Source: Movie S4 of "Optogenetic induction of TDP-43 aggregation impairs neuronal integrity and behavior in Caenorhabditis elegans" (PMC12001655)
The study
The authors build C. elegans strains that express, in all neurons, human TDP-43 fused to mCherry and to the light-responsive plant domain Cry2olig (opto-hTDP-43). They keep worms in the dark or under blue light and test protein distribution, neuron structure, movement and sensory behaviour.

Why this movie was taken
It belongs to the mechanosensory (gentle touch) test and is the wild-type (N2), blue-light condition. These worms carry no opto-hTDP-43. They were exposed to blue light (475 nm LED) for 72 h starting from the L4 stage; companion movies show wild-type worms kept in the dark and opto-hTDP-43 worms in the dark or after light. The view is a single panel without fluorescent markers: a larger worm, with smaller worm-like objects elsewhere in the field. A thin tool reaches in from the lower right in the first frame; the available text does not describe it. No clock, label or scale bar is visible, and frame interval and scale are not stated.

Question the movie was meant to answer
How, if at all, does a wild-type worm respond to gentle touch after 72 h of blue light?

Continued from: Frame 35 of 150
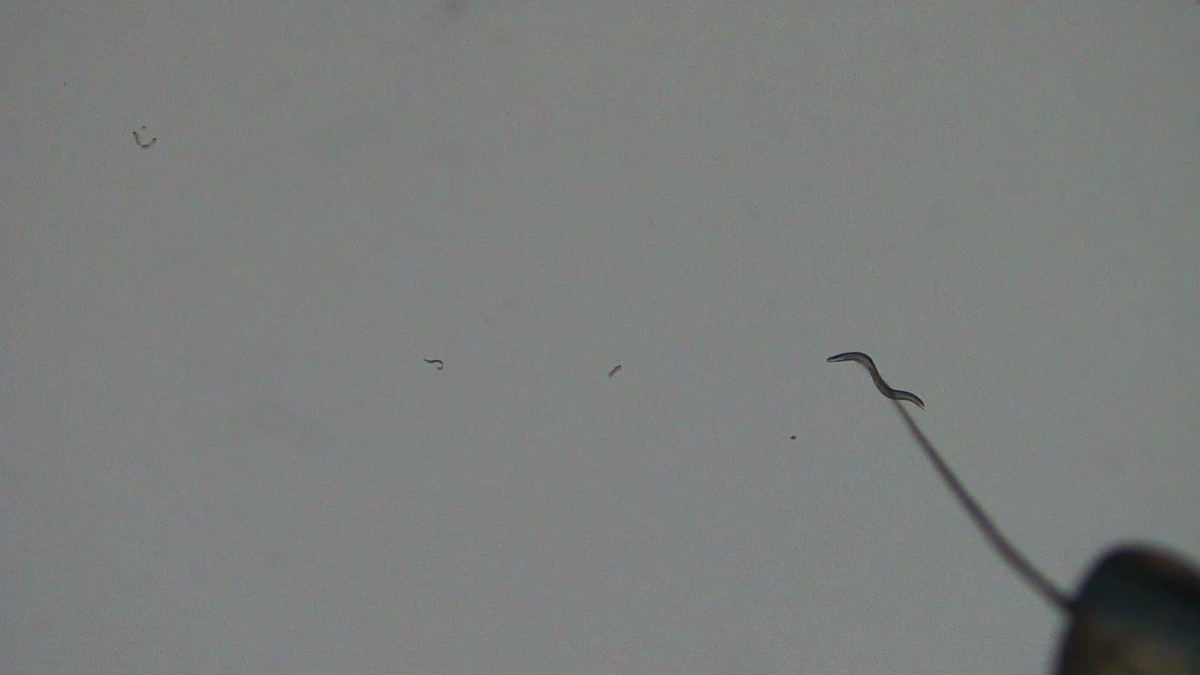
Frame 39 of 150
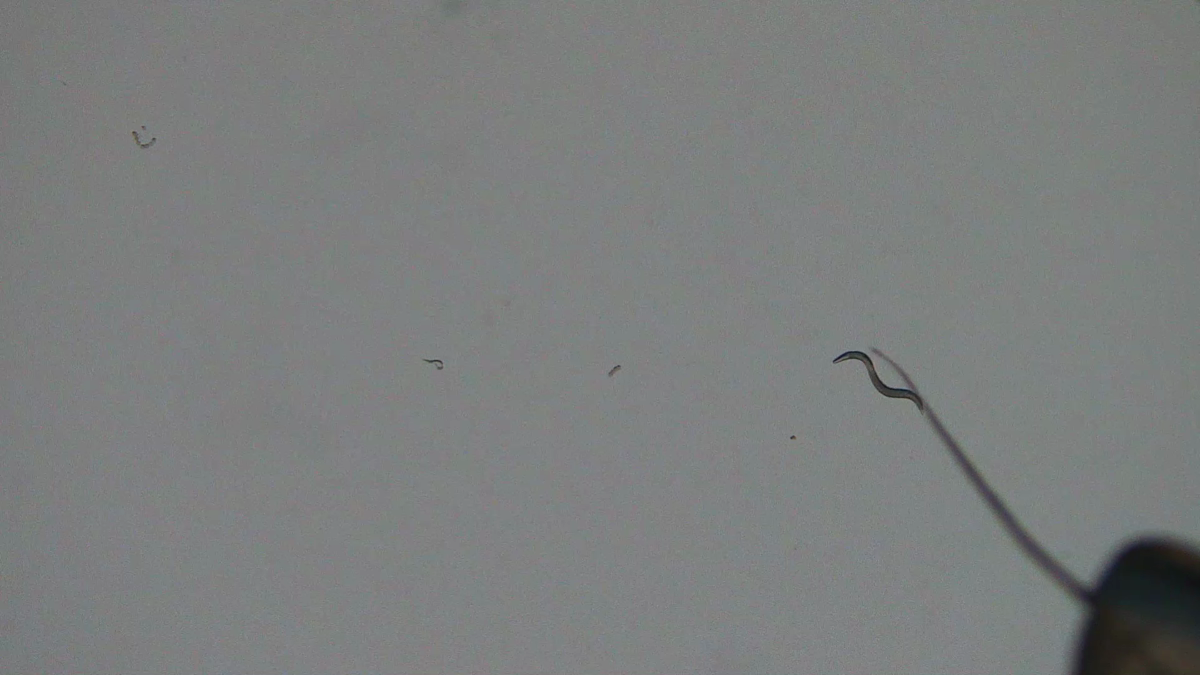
The worm keeps backing away from the stroked end: its head draws in by about a twentieth of body length and its tip dips, while the tail moves outward by almost as much. The bends in between tighten slightly, so some of the alternating muscle contraction goes into reshaping, but the animal as a whole is travelling backward. The pace is similar to that at the start of the reversal, without the sudden surge of a brisk escape.

The stroked end is blunt with a pale region behind its tip, as expected where the pharynx lies ahead of the dark intestine, while the opposite end narrows to a fine spike. This supports a reversal, which would use AVA and the A-type motor neurons.

The hair sweeps off the midbody and neck, and its shaft now lies by the tail tip. It is still blurred, and the body is neither dragged nor indented. Since the reversal began before this sweep and its pace does not change under it, the second pass probably did not touch the worm effectively.

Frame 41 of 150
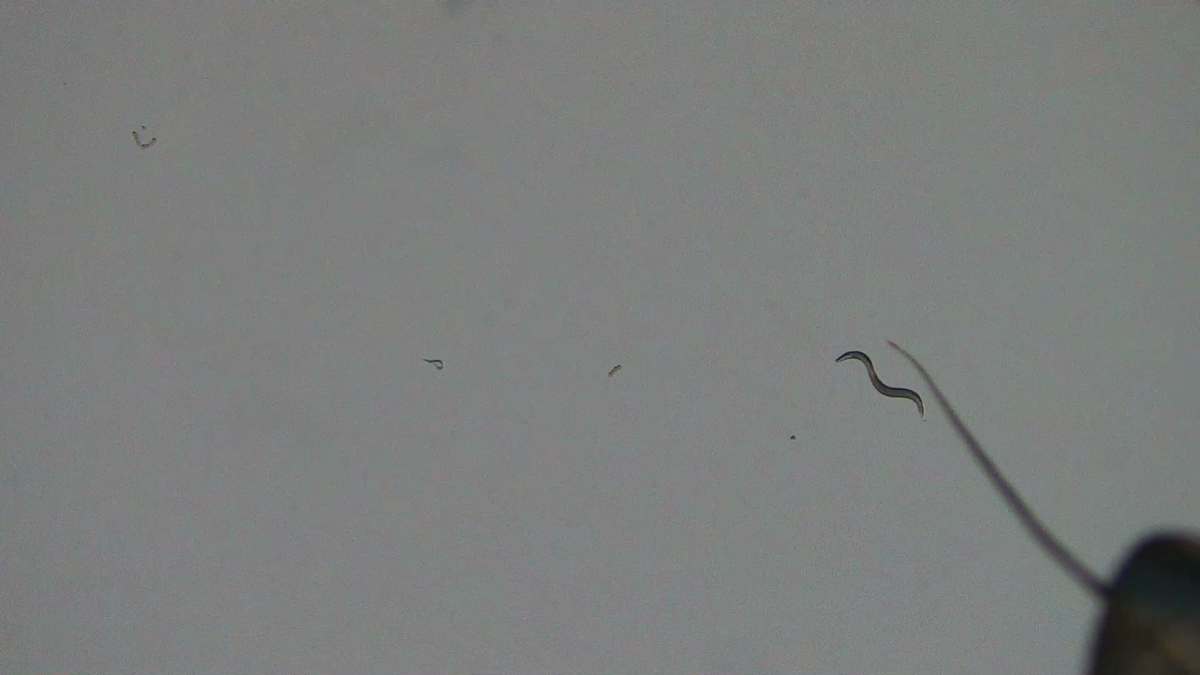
The worm continues its slow backward crawl, and slightly more of its muscle activity now becomes travel. The stroked, presumed head end draws in by two to three percent of body length, while the opposite end bends and extends outward by a little more. The main bends hold their places as the body slides through them. The gain is small and steady from frame to frame, with no burst of speed.

The outgoing end, now clear of the hair, thins to a fine, pale point. That supports calling it the tail, and so a reversal probably driven by AVA and the A-type motor neurons.

The hair has moved off to the side, leaving an open gap along the body. The movement therefore outlasts any contact, as a touch-triggered reversal can once command neurons are active, but a spontaneous reversal would also persist. Because it began before this sweep, the sequence still shows working locomotion after blue light more clearly than it shows touch sensing.

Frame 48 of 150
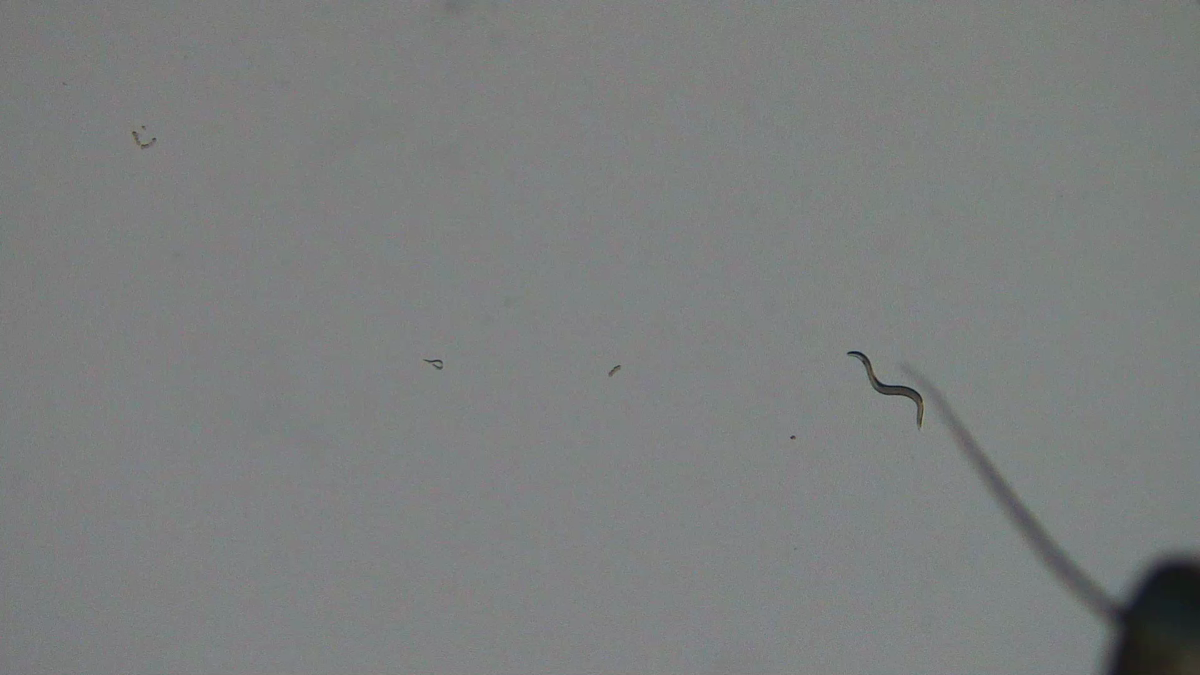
The worm's reversal reaches its fastest pace: muscle waves now turn cleanly into backward travel. The tail advances by about a tenth of body length, while the head draws in by a similar amount along the curve ahead of it. The midbody bends stay nearly fixed on the agar, so the body slides through its own track with little slip, unlike the earlier reshaping. It now moves at about twice the speed of the forward creep during the first stroke, and somewhat faster than its opening crawl.

The hair stays to one side throughout, then lifts and blurs, so no new contact sustains this run. Persistent activity in the backward command neurons, mainly AVA, probably does, by keeping the A-type motor neurons active. After blue light, coordinated backward propulsion is intact in this animal. A reversal that builds up and outlasts the stroke fits a touch response, although a spontaneous one could also persist this long.

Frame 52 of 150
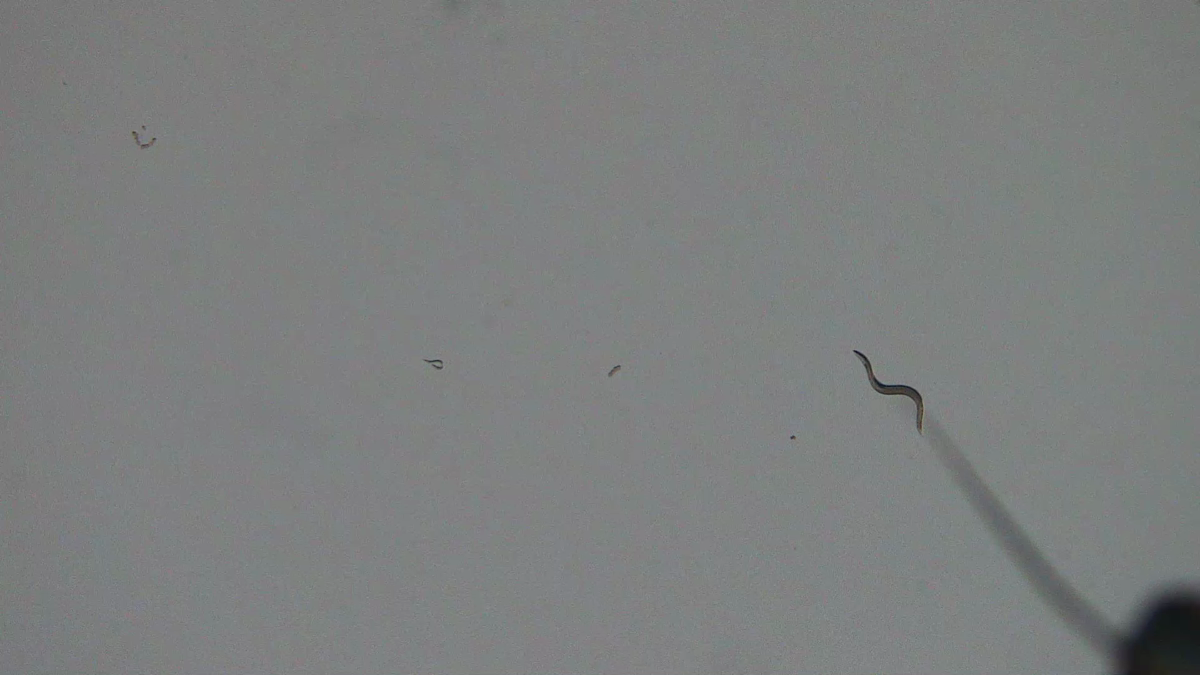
The worm keeps reversing, but it has begun to slow: it backs up by roughly a twentieth of its body length, at about three quarters of its peak pace. The head slides in and straightens as it leaves its last bend, while the tail extends slightly and the midbody bends stay put. Body-wall muscles are therefore still passing alternating contractions along the body with little slip, probably under AVA and the A-type motor neurons, although this drive may be starting to fall.

The hair blurs progressively and withdraws beyond the tail. Its faint overlap there is probably a raised, out-of-focus shaft and not contact, and the worm neither hesitates nor turns back. If that shaft had pressed on the tail, PLM acting through PVC and AVB should have stopped the reversal and driven the worm forward. The uninterrupted backing therefore supports a miss.

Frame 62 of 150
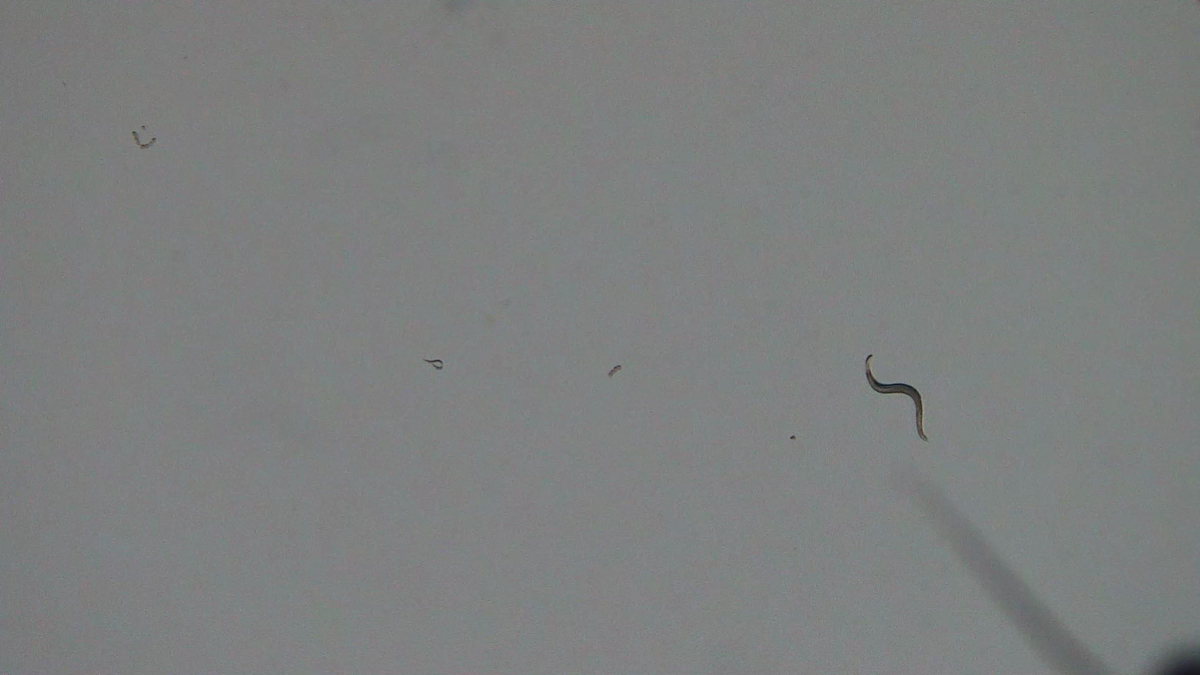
The worm ends its reversal: body travel fades over the first half of the interval, and then the head starts a new local bend. The tail gains only about a twentieth of body length before holding almost still, while the midbody bends stay fixed, so the propulsive wave has died away and muscle tone keeps the posture. The head tip then swings sideways off its former track into a small hook, and a pale stretch now shows plainly behind its dark tip, probably the pharynx ahead of the darker intestine.

A passively trailing tail would follow the body's path, whereas head and neck muscles can bend independently, so the hook also identifies this end as the head. In other work, a touch-evoked reversal ends with a head bend as forward crawling resumes, and after a short reversal that bend is usually shallow (PMC3614513). AVA activity is probably falling here, but no restart is visible yet.

The hair retreats, blurred and clear of the body, so the stop and the hook are probably internally generated. Switching between motor states works after blue light.

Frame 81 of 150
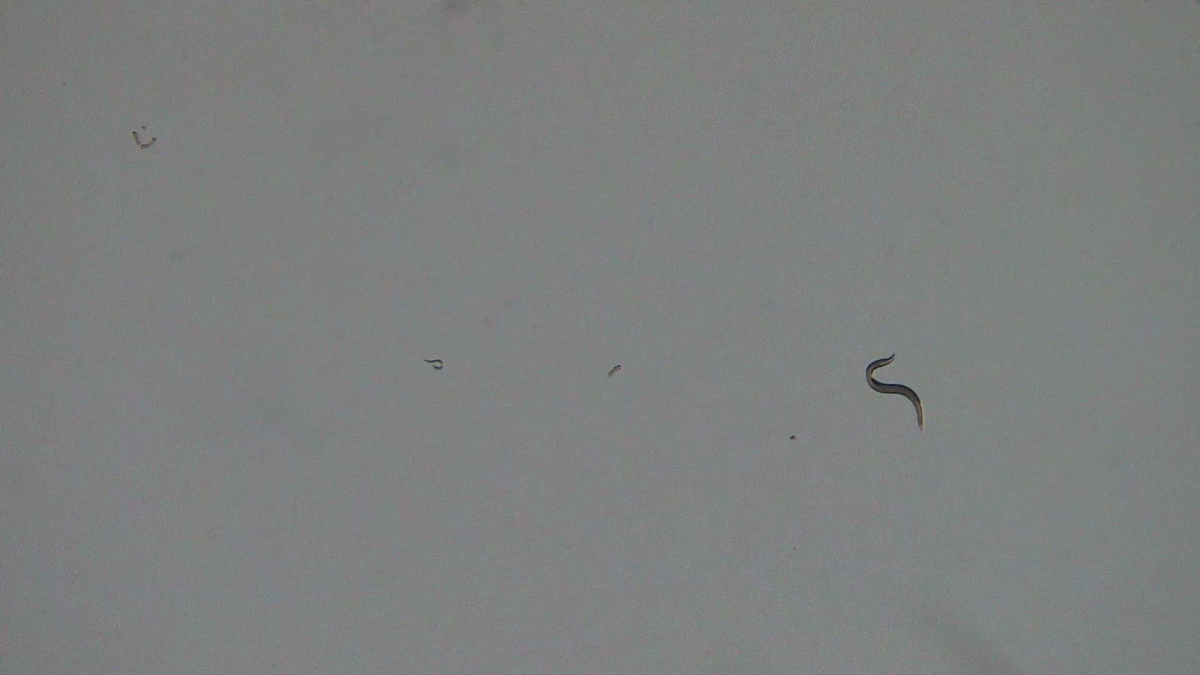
The worm switches direction again and starts forward crawling. The head first curls its small hook into a deep bend while the tail stays nearly still, and then the body feeds into the new curve. The tail is gradually drawn in along its track by about a tenth of body length. Late in the interval the head tip bends outward the other way, starting the next half-wave, so rhythmic dorsal-ventral alternation has restarted.

This is the familiar order of reversal, head bend and forward restart, with drive probably passing from AVA to AVB as head and neck muscles choose the new heading. The bend turns the head off its earlier line but never brings it round to touch the body, so this is not an omega turn. In other work, short touch-evoked reversals mostly end in such shallow head bends, and omega turns follow longer ones (PMC3614513).

The hair keeps withdrawing, far from the body, so fresh contact did not cause this switch. The change from backward to forward drive therefore comes from within the motor circuit and is intact after blue light.

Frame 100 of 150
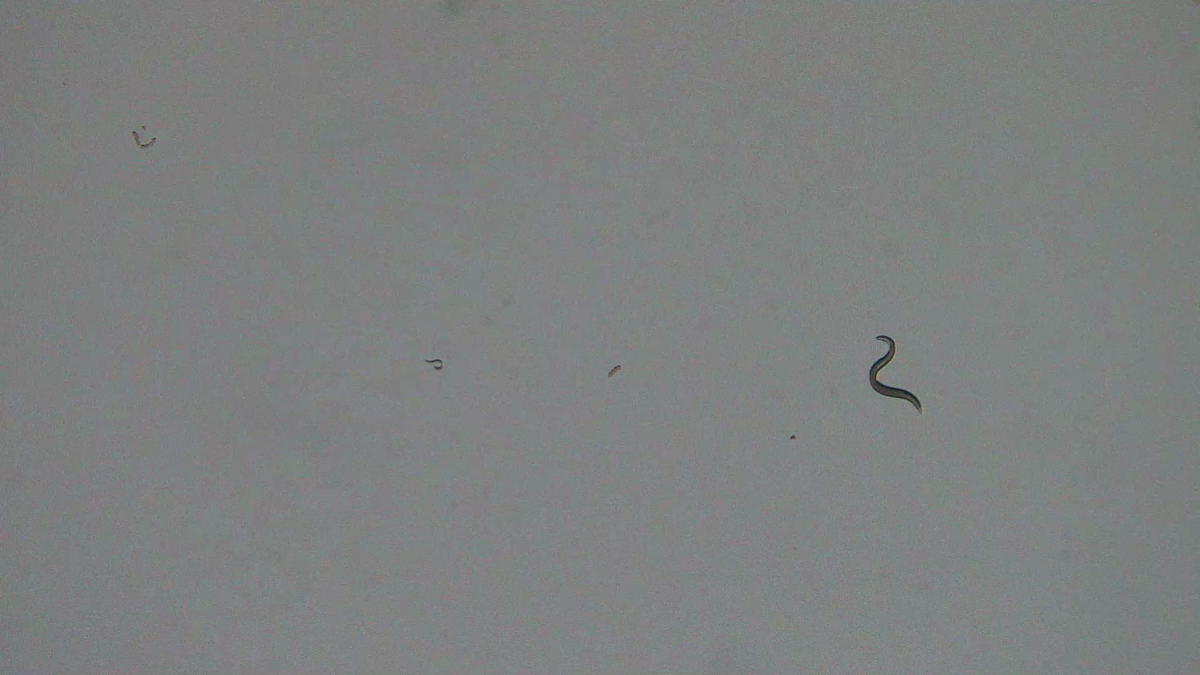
The worm is now in sustained forward crawling, and the drive that restarted in the last interval has become a full propulsive wave. The head tip extends, then curls over to the opposite side into a new hook. The bend behind it stays almost fixed on the agar, and the tail is drawn in along the track by somewhat more than a tenth of body length. The pace is steady, with little slip.

Each new bend appears at the head and the body follows it, as expected when AVB and B-type motor neurons pass the wave rearward. The run leads off at an angle to the worm's line before the stroke, so the reversal and head bend have given it a new course.

The hair has left the field, so this run is self-generated. The whole order, forward crawl, stroke on the neck, short reversal, head bend and forward crawl again, matches a modest anterior-touch response, although a spontaneous reversal would follow the same order.

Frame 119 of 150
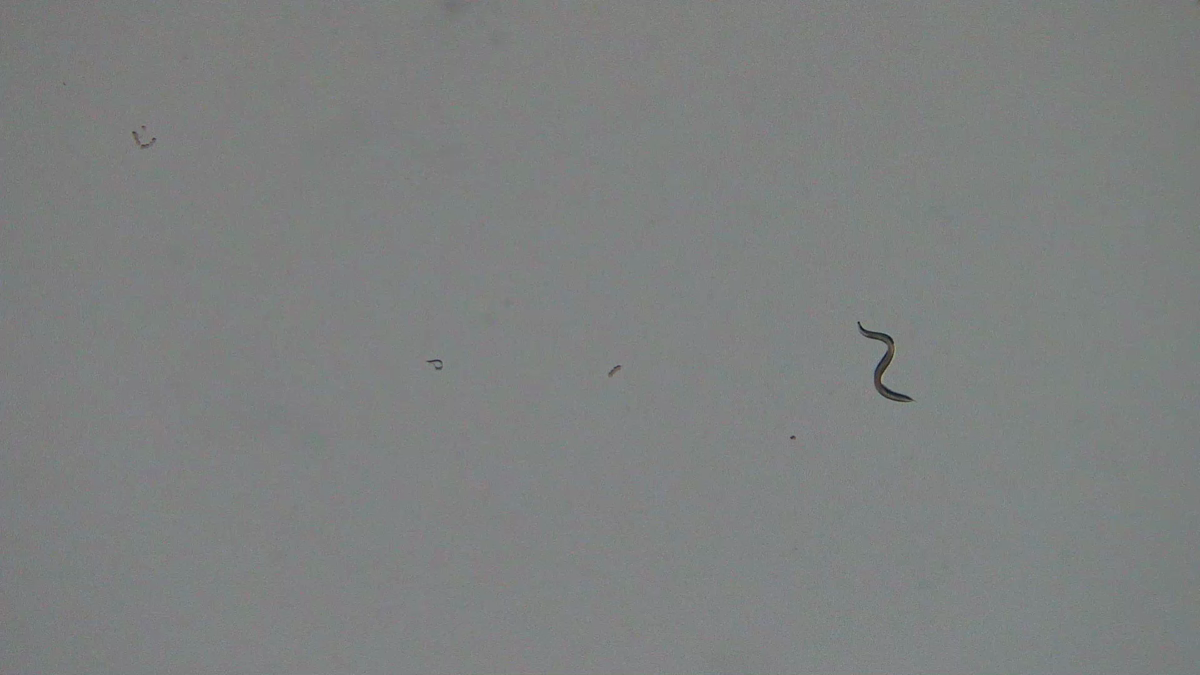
The worm keeps crawling in the same direction as in the last interval, with its head and neck muscles completing one swing and beginning the next. The leading hook first unrolls as that end reaches outward, and late in the interval its tip turns up to the opposite side. The bend behind it stays nearly fixed and the midbody bend slips slightly rearward, while the trailing end straightens and is drawn in by about a tenth of body length. New bends therefore start at the leading end and the rest of the body follows.

This pattern, with the trailing end again ending in a fine point, supports forward crawling, probably sustained by AVB and B-type motor neurons, though the leading tip is also narrow and dark.

The hair is still absent and the pace stays gentle, so this is self-sustained locomotion. It shows intact rhythm and propulsion after blue light, but adds nothing about touch sensitivity.

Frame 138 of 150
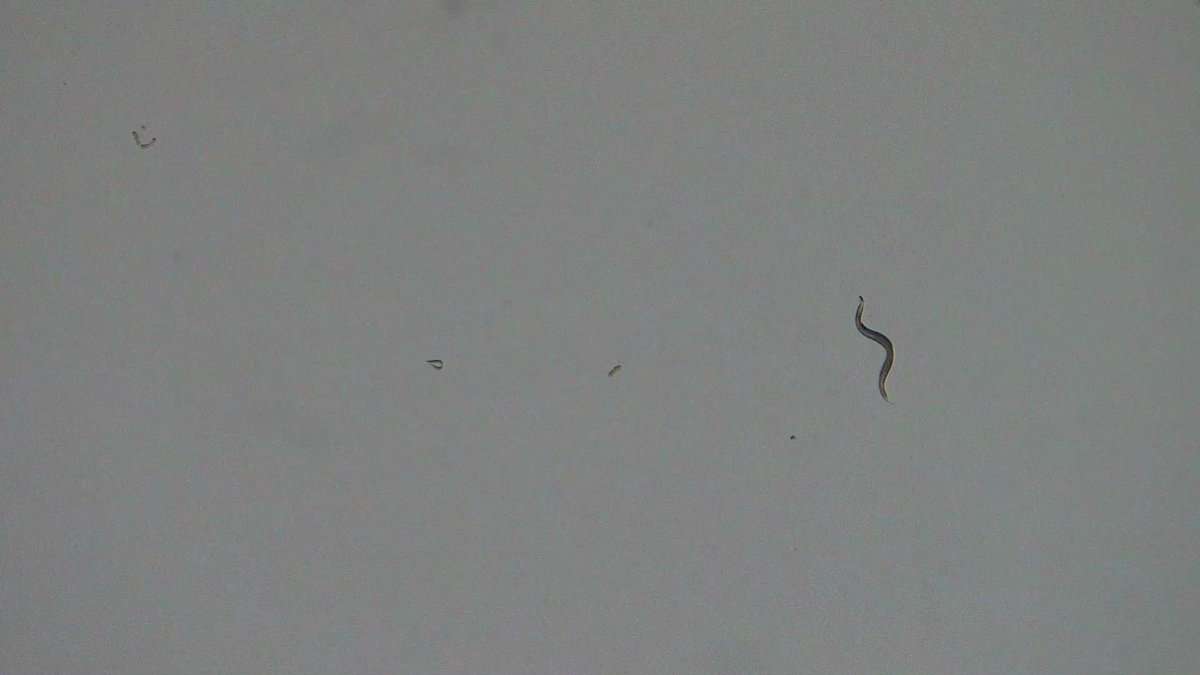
The worm keeps crawling toward the stroked end, still with no hair nearby, so its motor circuit is sustaining the same run. The leading tip reaches steadily outward by about a fifth of body length and finally flexes slightly to one side, as another head swing may be starting. The bends behind it shift somewhat rearward, while the last bend opens and the trailing end swings inward instead of retracing its track exactly. Waves of dorsal-ventral contraction are therefore travelling from the leading end and leaving at the rear, with modest slip on the agar.

A pale stretch shows just behind the dark leading tip, probably the pharynx ahead of the darker intestine, and the trailing end tapers to a thin, pale spike. Together with the wave direction, this identifies the leading end as the head with good confidence and the run as forward crawling, probably maintained by AVB and B-type motor neurons. The earlier stroke was then anterior and the retreat a reversal, although the movie alone cannot prove that touch caused it.

